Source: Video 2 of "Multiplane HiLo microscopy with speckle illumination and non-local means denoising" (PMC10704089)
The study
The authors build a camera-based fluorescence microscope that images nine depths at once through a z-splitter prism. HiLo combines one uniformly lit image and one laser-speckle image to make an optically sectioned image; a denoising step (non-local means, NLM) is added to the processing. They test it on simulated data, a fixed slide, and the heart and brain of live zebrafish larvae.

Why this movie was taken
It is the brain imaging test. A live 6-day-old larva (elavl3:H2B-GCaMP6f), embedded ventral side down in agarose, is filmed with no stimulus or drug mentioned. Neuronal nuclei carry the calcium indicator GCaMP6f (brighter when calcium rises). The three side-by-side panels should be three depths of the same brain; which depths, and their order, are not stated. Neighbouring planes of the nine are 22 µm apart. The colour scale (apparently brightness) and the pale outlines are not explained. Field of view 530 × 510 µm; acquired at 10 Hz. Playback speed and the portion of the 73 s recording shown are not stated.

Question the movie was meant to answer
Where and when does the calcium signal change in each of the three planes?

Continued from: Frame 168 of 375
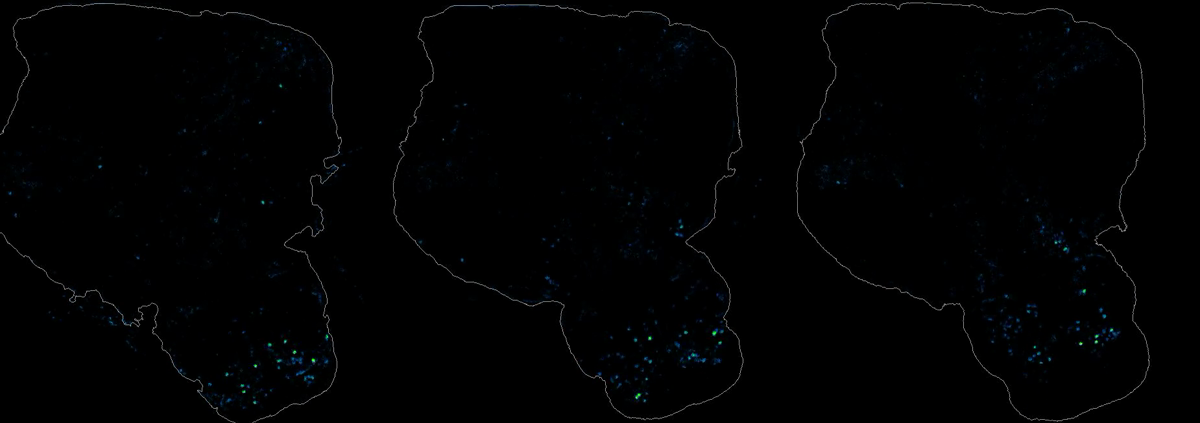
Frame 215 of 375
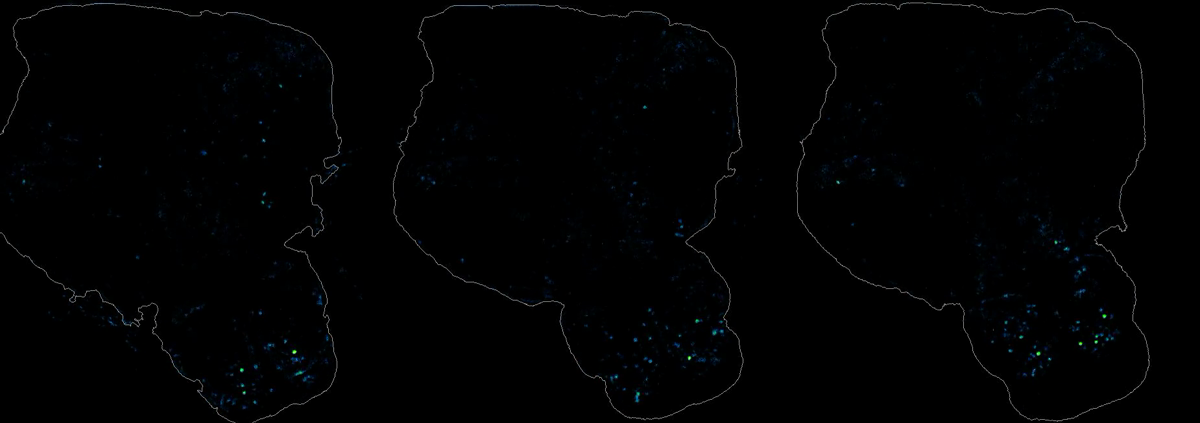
Individual forebrain neurons now dim and re-brighten within the interval, so the turnover includes repeated episodes in the same cells as well as new recruitment. In the middle plane, the far cluster's tip cells fade by frame 176, soon after two notch-side nuclei flare near 172. One of these is weaker at 184, bright at 191, weaker at 199 and brighter still from 207; a nearby cell is bright at 184, weak at 191 and bright again by 199. Intermittent bursts of firing explain this best, because the cells change out of step and the rest of the plane does not jump with them.

Other cells stay active longer. A left-plane notch-side neuron climbs to a peak near 207, and a far-cluster nucleus in the right-hand plane stays bright from 176, suggesting steadier drive.

The broad region also regains a little activity. Left midline neurons come up gradually and are clear from about 199. In the right-hand plane's far-side patch, the neuron lit at 168 stays on and strengthens, and a second begins to brighten beside it by 215. Meanwhile, the neuron at the lobe's base that rose through 168 dims.

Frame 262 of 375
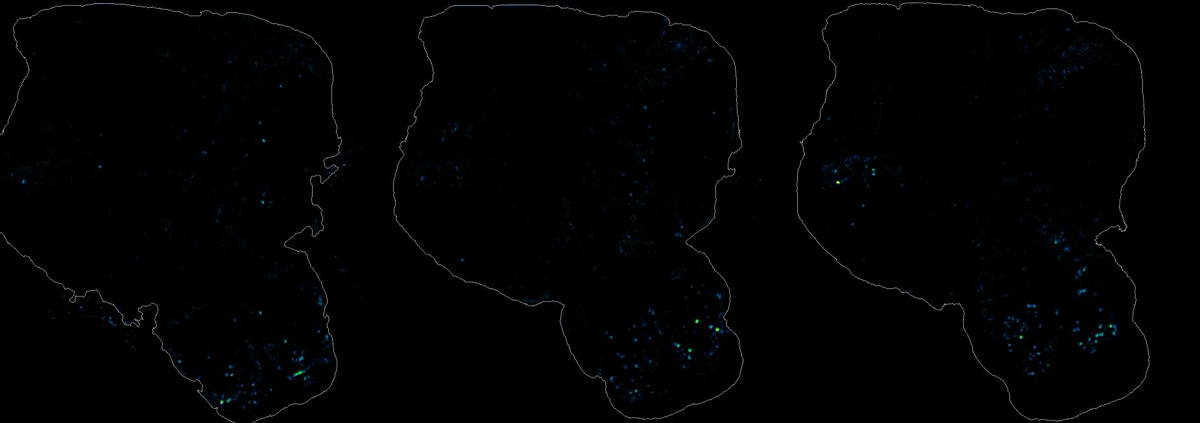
A small circuit on the far side of the broad region now sustains its activity and recruits neighbours. In the right-hand plane, the neuron on since about frame 165 strengthens by about half and stays bright. A second cell climbs to its peak by about frame 243, and dimmer nuclei fill in around them by 262. This firmer recruitment, unlike the weak signal at frame 68, suggests shared drive or local excitation, perhaps within the cell-body layer of the tectum. The left midline band behaves differently: it rises modestly to about frame 243, then falls back below its level at 215, so its return was transient.

The forebrain continues its turnover. In the middle plane, a notch-side edge neuron flares at 223 to 231, is nearly dark by 239 and is bright again from 250 to 262, consistent with repeated bursts. A deeper neighbour is bright, drops around 235 to 239 and recovers by 243, out of step with it, so these cells do not follow one common rhythm. In the left plane, the compact notch-side group strengthens from about 239 and persists, while several far-cluster cells peak around 246 and then fade.

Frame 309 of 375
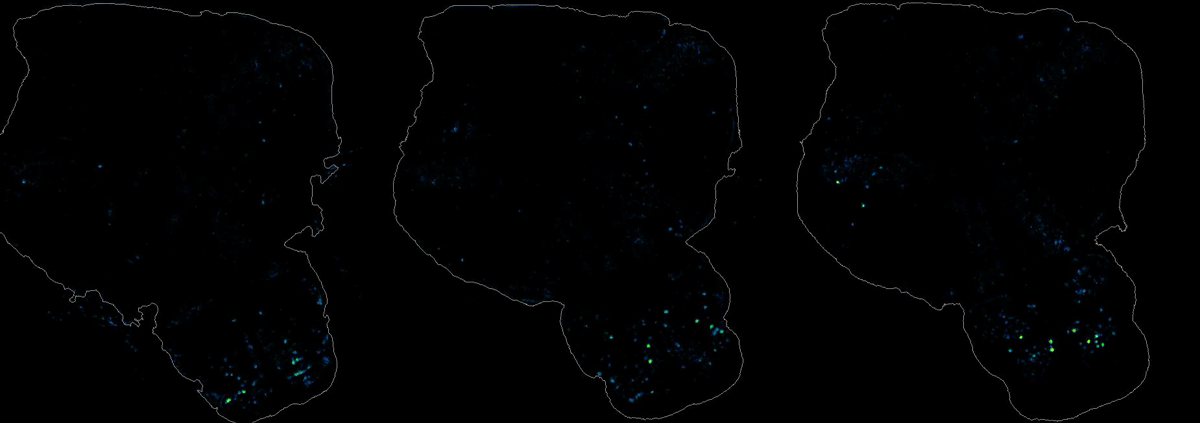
The small far-side circuit in the broad region keeps firing but changes its leading members. In the right-hand plane, its first neuron weakens slightly yet persists, the second cell fades, and a third, just outside the patch and already visible at 262, climbs to a plateau by about frame 282 and stays bright to 309. Dimmer neighbours remain active throughout and two more come up from about 290, so the local drive probably continues as individual cells enter and leave. In the middle plane, a neuron on the same side only flickers, so there is no firm sign that this population extends to that depth.

The forebrain combines steady and intermittent cells. In the middle plane, one notch-side neuron stays bright nearly throughout, while the edge neuron drops by 270 to 278 and is bright again by 297 to 309, its third episode since 215. A far-cluster tip cell flares at about 290 to 301. As it fades, two nuclei between the clusters reach their brightest by 309. Repeated return to the same cells fits recurrent bursts in a stable set of neurons.

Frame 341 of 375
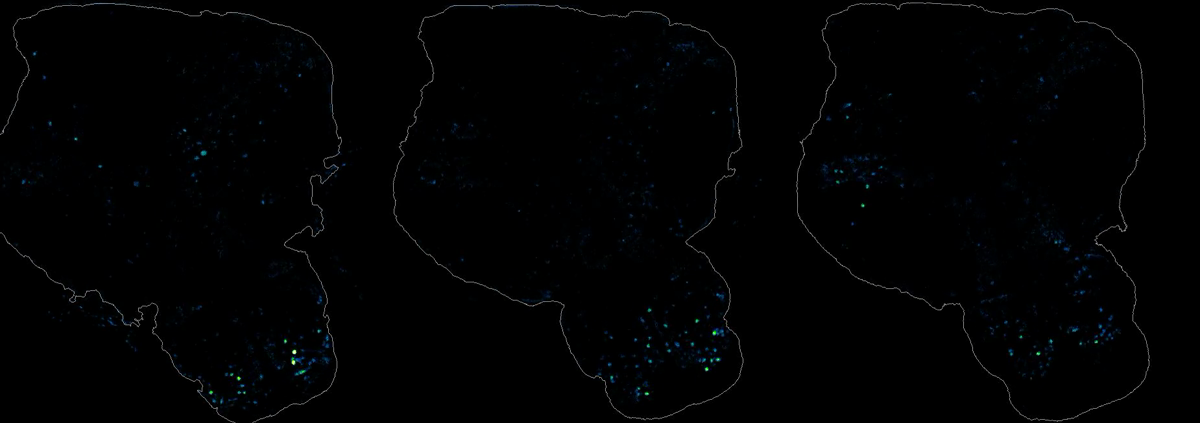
A second, smaller rise now spreads across the brain, in the left plane's broad region, parts of the middle and right-hand planes, and much of the notch-side forebrain. In the left plane, a nucleus at the position of the midline band's long-lasting cell, dark at 309, lights from about frame 320 and is strong by 341, with dimmer cells around it; the band as a whole nearly triples from a very low level. Scattered far-side neurons come up there from about 325 to 336. In the right-hand plane, cells just beyond the sustained patch, toward the far end, rise from about 318, and the third neuron stays bright while the patch's first one weakens. This overlap suggests shared input, perhaps including a tectal assembly; in other work, the larval tectum forms such assemblies spontaneously [PMC8075578]. The middle plane's far-side group is out of step, flaring around 318 to 330 and fading by 336.

The middle plane's notch-side forebrain gains about a third, and the left plane's notch-side neurons climb from about 322 and remain high. In the right-hand plane, however, the brightest forebrain cells fall after 314, and others on the notch side peak around 325 to 330, then weaken. The shared rise is therefore not uniform, and separate subsets keep their own timing.

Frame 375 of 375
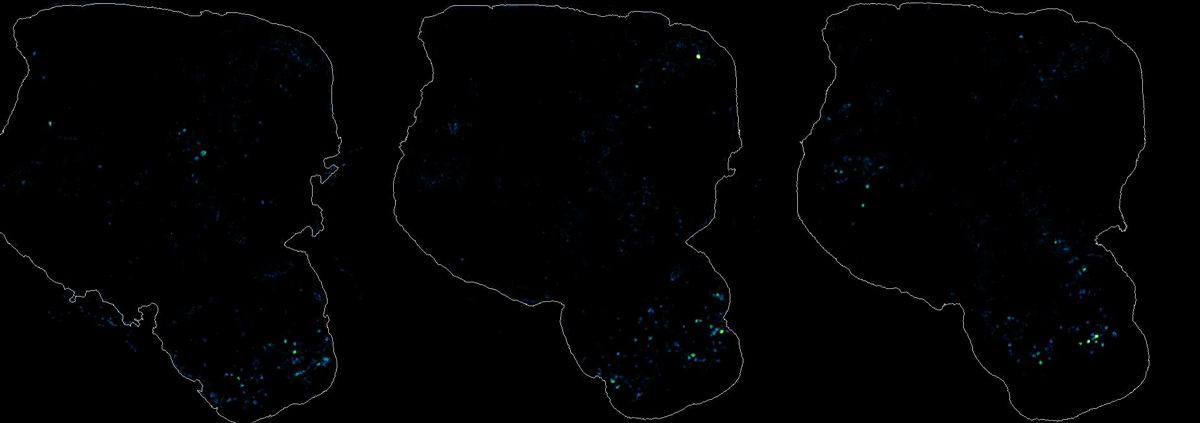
The second rise crests at about frame 350 and only partly subsides, while an isolated neuron elsewhere switches on strongly. In the right-hand plane, several cells just beyond the sustained patch fade from about 350 and the patch's first neuron nears darkness, although the third and some neighbours persist or strengthen. In the left plane, one scattered far-side cell fades while another keeps brightening, and the midline nucleus holds. The shared input has therefore probably weakened, leaving some cells still driven or slowly clearing calcium. In the middle plane, one neuron near the far end on the notch side is undetectable at 358, bright by 364, peaks near 369 and is still bright at 375. Its neighbours stay dim, so this looks like a strong individual burst.

Forebrain turnover continues to the end. In the left plane, the brightest notch-side pair declines in sequence, and edge cells flare at 364 to 369, then weaken. The right-hand plane's notch-side neurons instead strengthen from 347 and remain active, while the cluster opposite stays low, again favouring separately driven subsets.

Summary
In this larval brain, firing lets calcium into neurons, and nuclear GCaMP6f reports it slowly, so each bright nucleus reflects recent firing. Times are frame numbers, because playback speed is unknown. The main event is a brain-wide surge: after a small dip in the forebrain, most active populations in all three planes rise together from about frames 3–5, crest at about 22–34, fall halfway back by about 60–95 and settle by about 120–170. The midline band and the middle plane's notch-side group grow about fourfold; the probable forebrain, already active, grows by about a third to two thirds. Within and after the surge, forebrain membership keeps turning over: a compact group forms around 62–68, a brief ensemble peaks near 70–75, and some neurons dim and re-brighten within several frames (184–207). A small far-side circuit in the right-hand plane takes the opposite course: its first neuron switches on from about 160, neighbours join by 262, and leading cells change by 309. A second, smaller rise in several regions crests near 350 and only partly subsides. So a shared drive and separately driven subsets coexist. The tissue shows no measurable drift or sudden plane-wide jump, so focus shifts are unlikely to explain the quick single-cell changes.

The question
The movie answers this partly. In the left plane, signal changes in the forebrain and in a midline band that crests at about 25, is half gone by about 74, is weak by 121, and returns slightly near 243 and more near 350. In the middle plane, it changes in the forebrain, in central and notch-side groups (crest at about 24–26, half gone by about 76–87), and in one far-end neuron that switches on between 358 and 364. In the right-hand plane, it changes in the forebrain, in paired groups at the lobe's base (crest at about 26–31, half gone by about 70 away from the notch and 96 beside it), and in the far-side patch, which grows from about 165 to 340. The first surge is shared by the three planes; the later changes are mostly local. Exact seconds, depths, firing rates and confirmed anatomy remain unavailable, and baseline processing may hide weakly active neurons.

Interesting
1. Much of the brain surges and then decays slowly. This could be a visual response to the imaging light that adapts, or a spontaneous state change; in other work, onset of the blue light used to excite GCaMP itself activates the larval habenula [PMC5670518]. The pattern is clear, but the cause is a guess: the clip may not start at light onset. Bleaching may add to the decline but cannot produce the rise or the cells that brighten during the decline. Test: vary light onset, compare blind larvae, and use two-photon excitation.

2. The right-hand plane's paired groups are stronger, and decay later, on the notch side. They might be habenulae, where most light-responsive neurons lie on the left [PMC3969106]; the notch side would be the fish's left if this is an unmirrored view from above. They could instead be thalamus, or a tilted head could place the two sides at different depths. Confidence is low. Test: register to a brain atlas and image several larvae in both orientations.

3. A left-plane nucleus at the same midline position is bright at 68, at less than half that at 215, dark at 309 and bright again from about 341 to 375. One neuron may be recruited repeatedly into a stable circuit. Confidence is moderate for recurrence, low for a circuit. Test: single-cell traces from longer recordings, then ablation or optogenetic activation of that cell.

